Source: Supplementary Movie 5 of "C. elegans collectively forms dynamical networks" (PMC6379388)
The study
The authors grow very large numbers of C. elegans on dog food agar, which keeps them in the dauer state, and film how crowds of worms arrange themselves and move on a surface. They vary outside conditions (substrate, humidity, worm density) and the worms' own motility (mutations, optogenetics), and compare with an agent-based model.

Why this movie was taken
It shows mec-4(e1611) mutants, which lack normal function of a mechanosensory sodium channel and were already known to crawl along more tightly curved paths than wild type. A matching wild-type movie is Supplementary Movie 3. Worms that climbed onto the inside of a Petri plate lid are filmed from above. The plate bottom is warmed from 23 to 26 °C (about 1 °C per min), so water evaporates from the agar and humidity inside gradually rises. Single greyscale view, no fluorescent marker. The large object at the centre is a lump of dog food on the agar below, not on the lid. Acquisition about 1 frame per s; printed clock 0.0 to 37.3 min; played 100 times faster than real time. Scale bar 3 mm.

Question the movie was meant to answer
How are the mutant worms on the lid arranged, and does the arrangement change in form or size as humidity rises?

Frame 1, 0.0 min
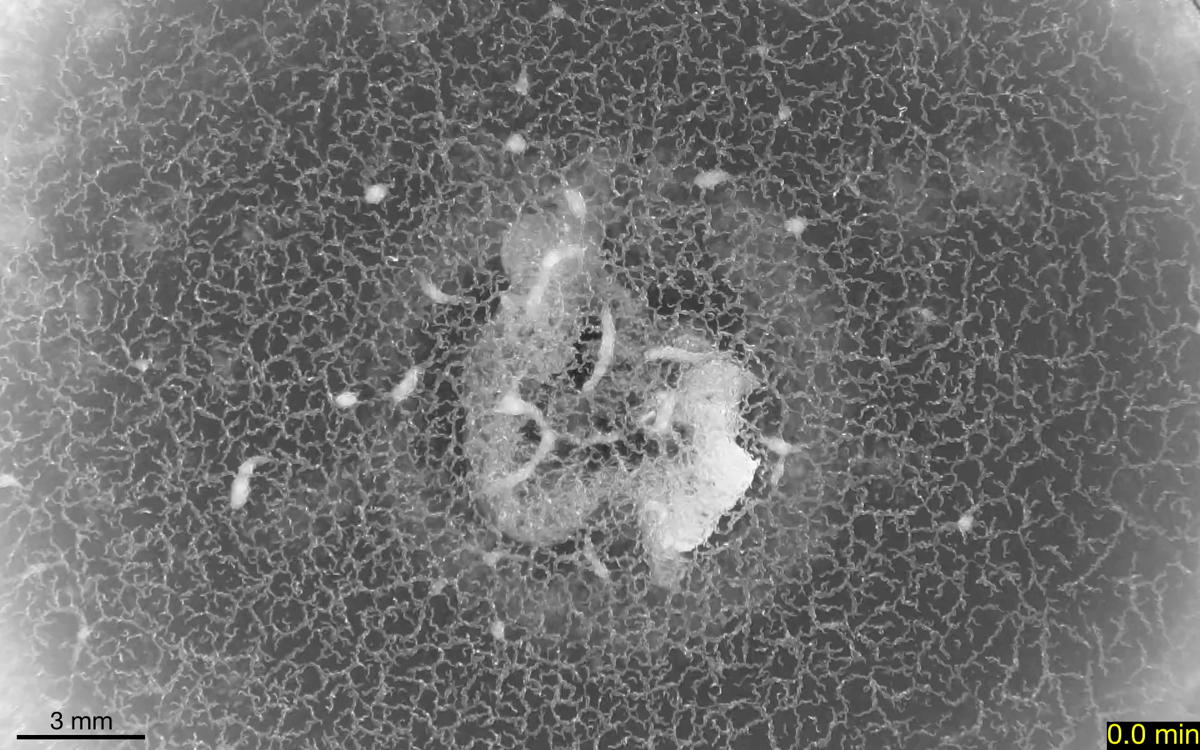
These C. elegans, mostly dauers judging from the culture method, crawl by bending waves on the thin water film coating the lid. Each worm carries a meniscus, so worms that touch are probably pulled together by capillary force. They then slide along one another, align and form bundles, while undulation and turning let individuals leave and rejoin. The mec-4 channel normally acts in the touch receptor neurons. Other work shows that e1611 encodes a hyperactive channel that kills these neurons in growing worms, whereas in dauers many truncated axons regrow and touch responses recover (PMC6347329), so this crowd may not be uniformly touch-insensitive. Because the mutants curve more tightly, the experiment asks whether single-worm motility sets the form and scale of the crowd, and whether rising humidity, which should change the film and so the attraction, reshapes it.

At the start, the worms have already joined into a network across the lid: thin, kinked strands, often only one or a few bodies wide, meet at junctions around nearly worm-free compartments roughly 0.5–1 mm across. The mesh is finer and more closed around the area above the food, perhaps because worms are denser there, and looser farther out, with many free-ending branches. Scattered thick clumps are probably piled worms. The crowded mass at the centre is largely the food on the agar below, so it says little about the lid network. One frame cannot show turnover.

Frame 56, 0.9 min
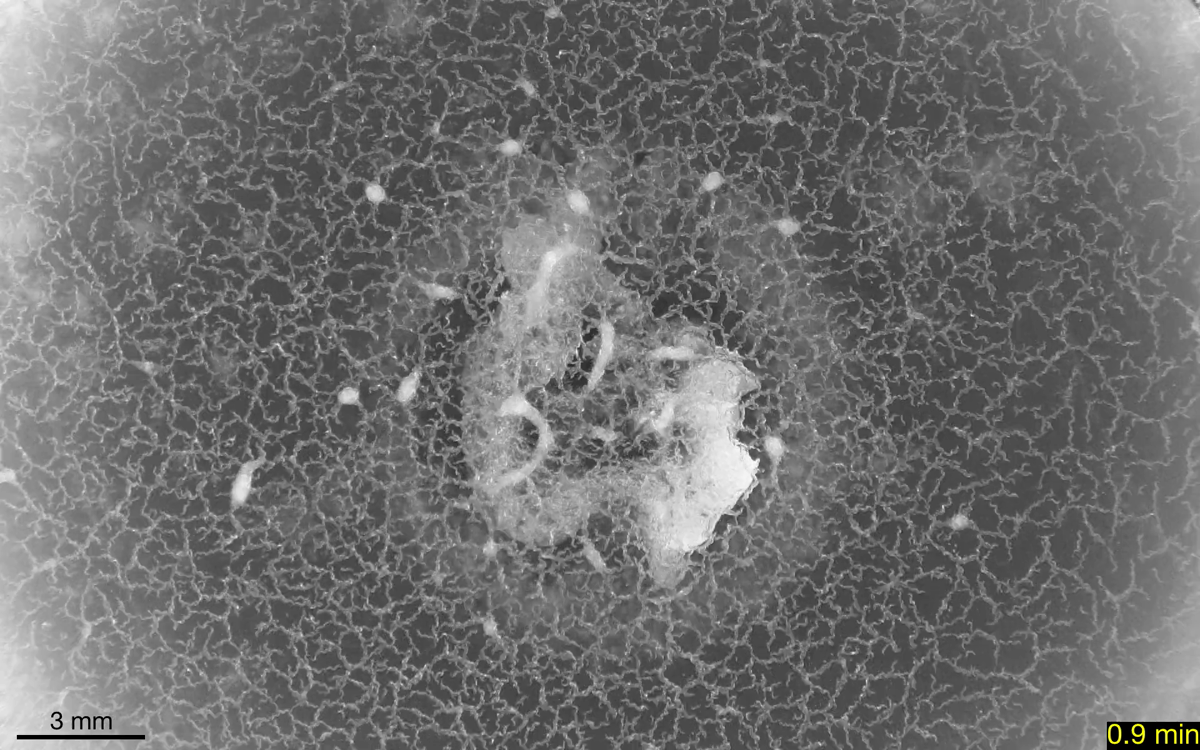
The mutants' network is dynamic: worms rebuild it continually while its overall form persists. Within a minute, strands bend, detach and rejoin, so most compartments beside the food can no longer be matched to those at the start, yet the worms still form thin, kinked strands around gaps of about the same size. This suggests a balance between capillary attraction, which holds touching worms together, and crawling and turning, which pull bundles apart and carry free ends to new contacts. Tight turning in the mutants probably helps keep strands short and crooked, though only the wild-type comparison can test that.

The thick clumps turn over far more slowly and mostly hold their places. Several elongated ones shorten or round up, and the bridge across the central gap shrinks to a short remnant. These may be worm piles or columns pulled compact by cohesion, though their height cannot be seen.

Any humidity rise this early is probably small, and no clear change in network scale has appeared.

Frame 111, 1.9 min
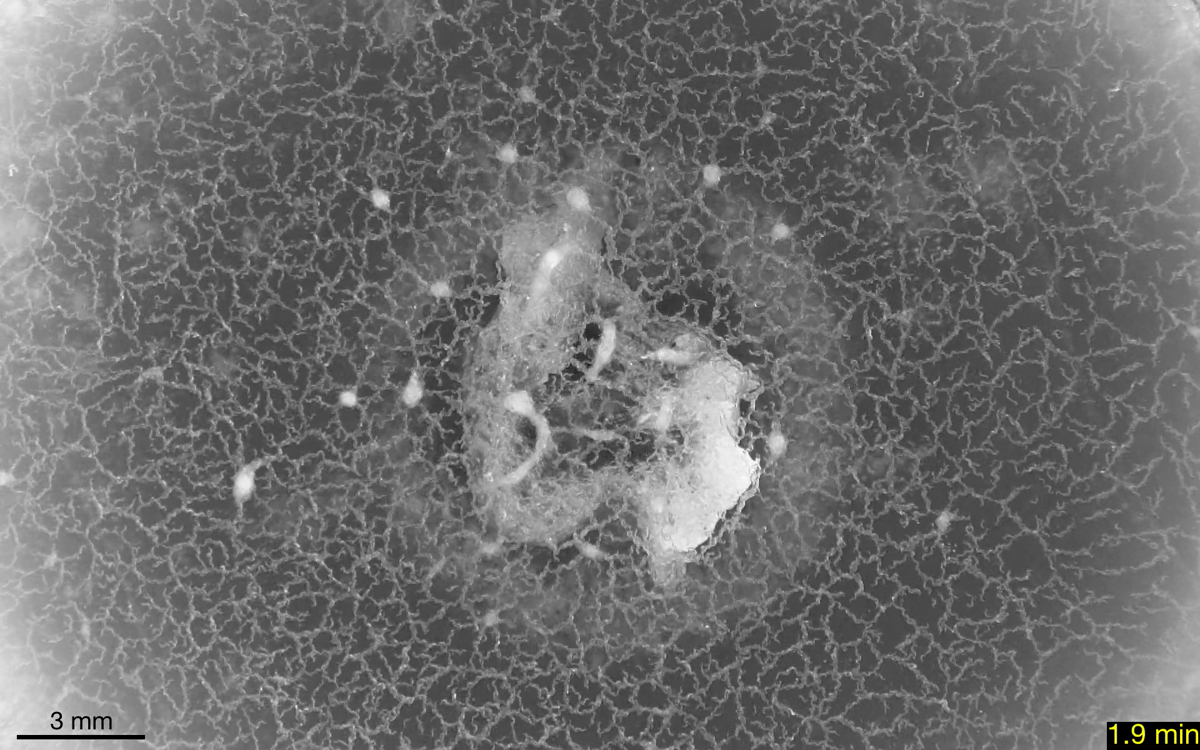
The mutants keep remaking the network without coarsening it. Strands beside the food bend, break and reconnect within tens of seconds, so individual compartments are lost, yet the worms still enclose gaps of roughly 0.5–1 mm with similarly thin, crooked strands. This supports a steady state in which joining and leaving roughly balance. If humidity has begun to rise, it has not visibly shifted that balance.

The thick clumps remain the slow part of the system. Several, including two flanking the food, become more compact and round, while others keep thin tails; such tails may be routes by which worms enter or leave, though no individual can be followed. A small clump far from the food drifts slightly and becomes fainter, so clumps are not permanently fixed.

The bridge across the central gap, which I described as shrinking to a remnant, has lengthened again into a thin strand. Its shortening was therefore reversible, and cohesion alone does not explain it; worm movement probably contributes.

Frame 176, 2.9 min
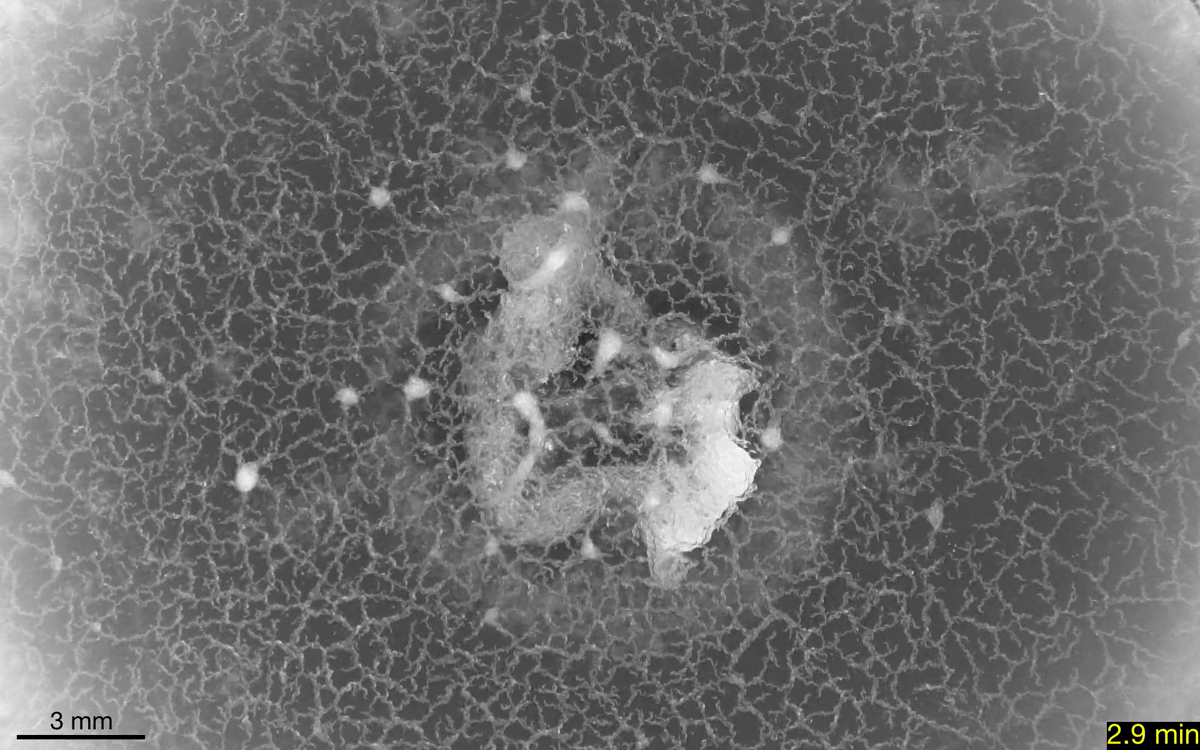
The mutants still replace strands quickly while keeping a thin, closed mesh. Left of the food, compartments merge and are divided again by newly joined strands. Across the lid, however, worms end the minute enclosing roughly a tenth fewer compartments than in the first minute, with somewhat wider gaps above and to the right of the food. That is close to the mesh's own variation, so it only hints at a response to humidity.

The clumps change more gradually, and in both directions. The largest one left of the food draws in its tail over the minute and ends nearly round, and a column in the central gap shortens into a compact blob. Meanwhile, the small clump nearer the food grows fainter and gains a short tail, and another beyond the food's upper side becomes angular. Cohesion probably gathers worms into some piles as others lose them, though a hanging column that tilts would also change its outline.

The central bridge has shrunk to a short remnant again, which supports repeated extension and withdrawal by moving worms rather than one-way compaction.

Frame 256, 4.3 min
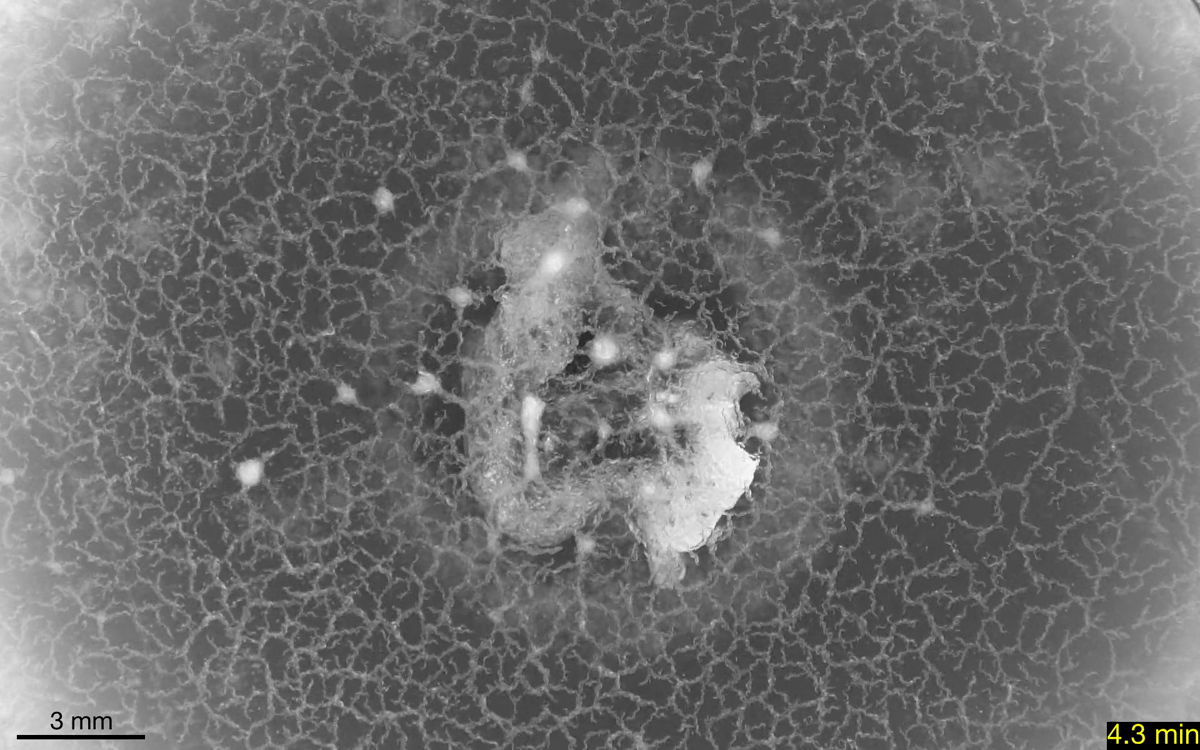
The mutants are beginning to coarsen their mesh while still exchanging contacts constantly. Left of the food nearly every compartment is replaced, but across the lid worms now enclose roughly a fifth fewer compartments than at the start. The loss is clearest above and to the right of the food, where a few gaps exceed 1 mm. Strands also persist slightly longer before they are replaced. Worms may be leaving their neighbours less readily, as stronger capillary attraction in moister air would cause, but the movie does not measure humidity. The form remains a thin, closed network.

The clumps now hint at a size-dependent fate. Several of the smaller ones lose substance: one below the food fades almost into the surrounding mesh, and the faint one far to its right shrinks. Worms are probably leaving these piles for attached strands faster than others join. The largest clump left of the food persists, although it regains short projections, so its earlier rounding was not final. Its neighbour beside the food becomes angular where strands meet it, as if pulled or fed by worms there.

Within the central gap, the blob rounds further, and the long hooked column gradually straightens and shortens. Cohesion could compact these piles, but tilting of a hanging column could also straighten its outline. The central bridge stays a small remnant.

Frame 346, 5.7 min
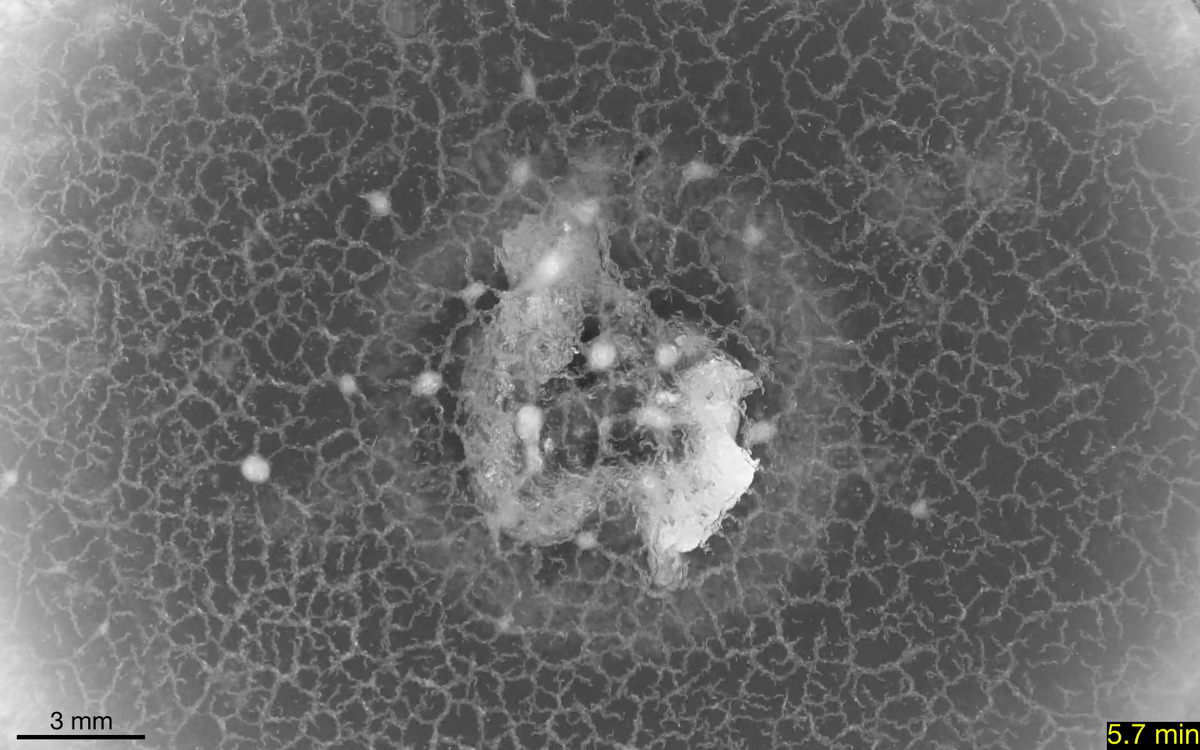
The mutants are now clearly coarsening their network, so the decline in compartments seen at 4.3 min has continued and quickened. Across the lid, worms enclose nearly a third fewer compartments than at the start, and above the food about half as many. More gaps there and to the right reach about 1 mm or slightly more, while those to the left and below widen less. Strands look a little thicker and last longer before being replaced. Worms are probably being gathered into fewer, fuller bundles, as stronger capillary attraction in moister air might cause. The network keeps its closed form.

Worms also regather at an old pile: the small clump in the mesh below and left of the food, which had thinned almost to a junction, becomes more compact again in the same place. The largest clump left of the food and its angular neighbour become round again, while the hooked column shortens and gathers mass at one end, consistent with cohesion compacting them. Several small clumps, including the one nearer the food's lower edge and the one far to its right, survive, weakening my suggestion that small piles are generally lost.

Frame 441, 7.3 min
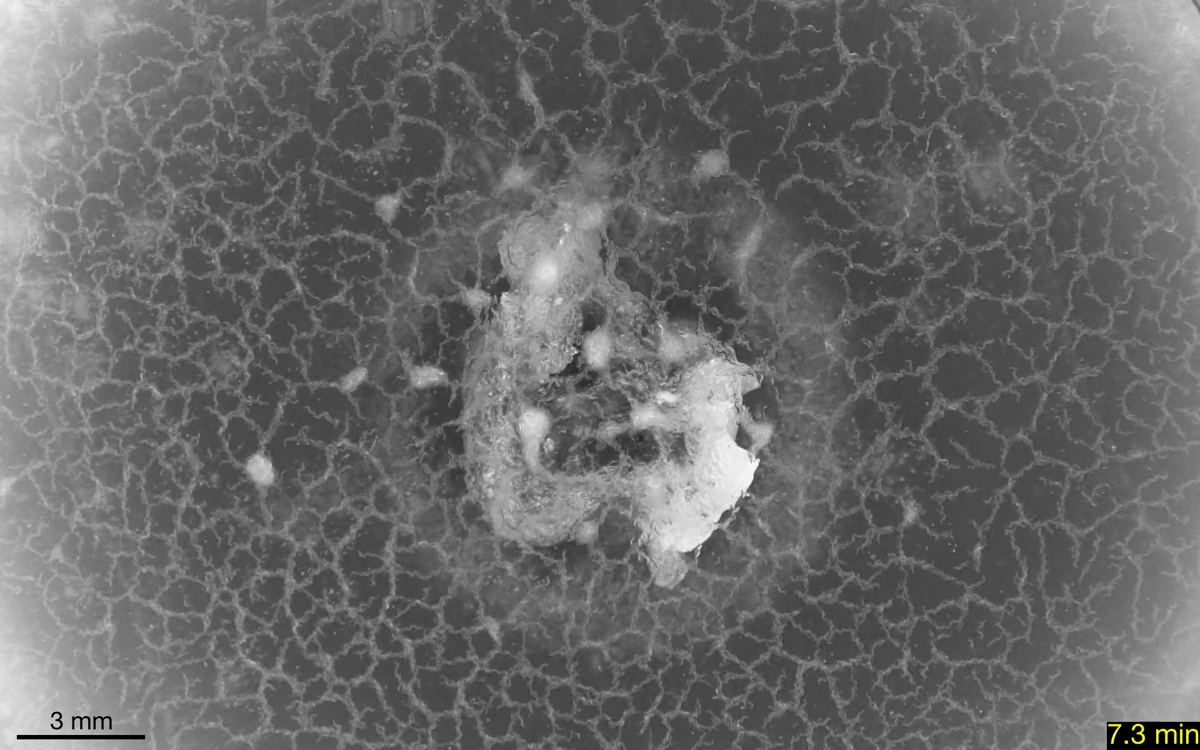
The mutants are coarsening their network everywhere, so the change seen by 5.7 min has persisted and spread. Right of and above the food, worms enclose many compartments about 1–1.5 mm across, while those to the left and below lag at about 0.6–1.3 mm. The strands between them look fuller, with fewer fine partitions. Contacts still turn over within a minute or so, though more slowly than at the start, so worms are probably being regathered into fewer bundles as they rebuild, rather than a fixed mesh stretching. Stronger capillary cohesion in moister air would do this by making it harder for a worm to leave its bundle, though worms leaving the lid could also open gaps. The form remains a closed network.

The clumps do not simply grow with it. The two beside the food's left edge elongate, as does one to its upper right, and a blob bordering the central gap becomes diffuse, so piles are being reshaped or columns are tilting. The small clump below and left of the food stays faint, and the central bridge lengthens again.

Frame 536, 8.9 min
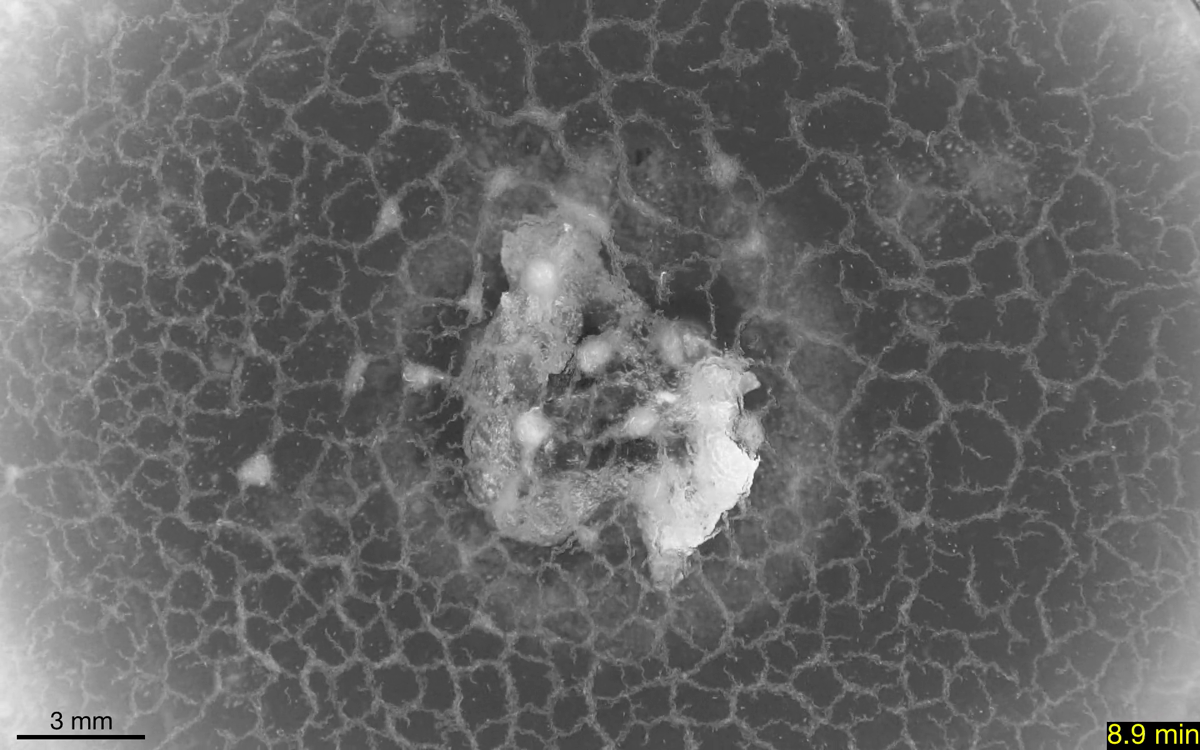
The mutants are now coarsening the network quickly and across the whole lid. To the right of and above the food, worms enclose many compartments about 1.2–1.9 mm across, while those to the left and below mostly remain nearer 0.8–1.4 mm. Gaps enlarge progressively as fine partitions disappear and the remaining strands thicken, so worms are probably joining fewer, fuller bundles. Many bundles also run straighter between three-way junctions, as if cohesion gives them an effective line tension. Rising humidity strengthening capillary attraction would fit, though worm loss from the lid is not excluded. Short free ends still reach into the gaps, so worms can still leave bundles, and the form remains a closed network.

The clumps beside and above the food become more ragged or drawn out along attached strands, and the long-stable one to the left loses its round outline by the end. These piles may be exchanging worms with the bundles. Within the central gap, the hooked column instead rounds up, and the bridge shortens again into a compact blob.

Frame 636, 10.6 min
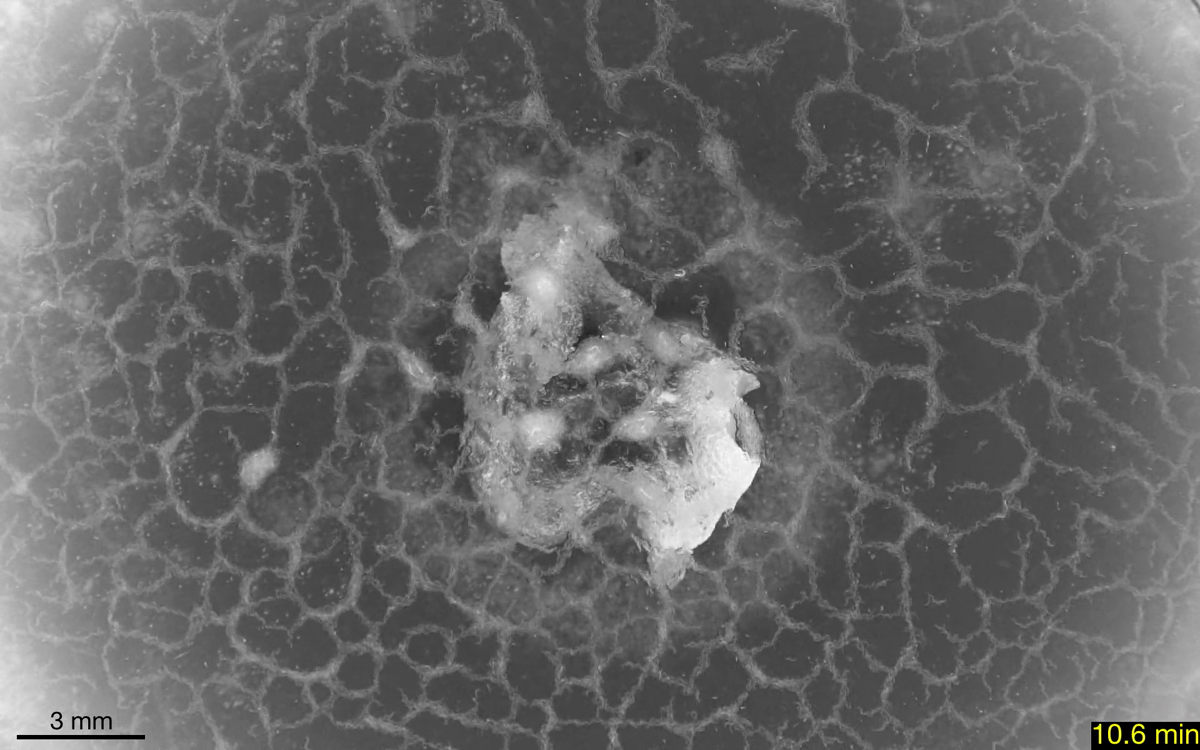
The mutants continue to coarsen the network. Many compartments to the right of and above the food now reach about 1.4–2.2 mm across, the longest about 3 mm, and several to the left about 1–1.7 mm, while many below stay near 1–1.5 mm. Neighbouring compartments merge progressively as partitions disappear, and the remaining bundles become fuller and smoothly curved, as expected if stronger capillary cohesion keeps worms in their bundles. The regional difference may reflect local humidity or worm density, which the movie does not measure.

Above the food, the network is no longer fully closed: a very wide gap holds a detached island of worms, and nearby bundles end freely. Worms there may be too few to keep every connection, or bundles may be retracting after they break.

The elongated clumps at the food's left edge and upper left are drawn into strands and become parts of compartment walls, supporting exchange between piles and bundles. The clump farther left stays compact, so not all piles are being absorbed.

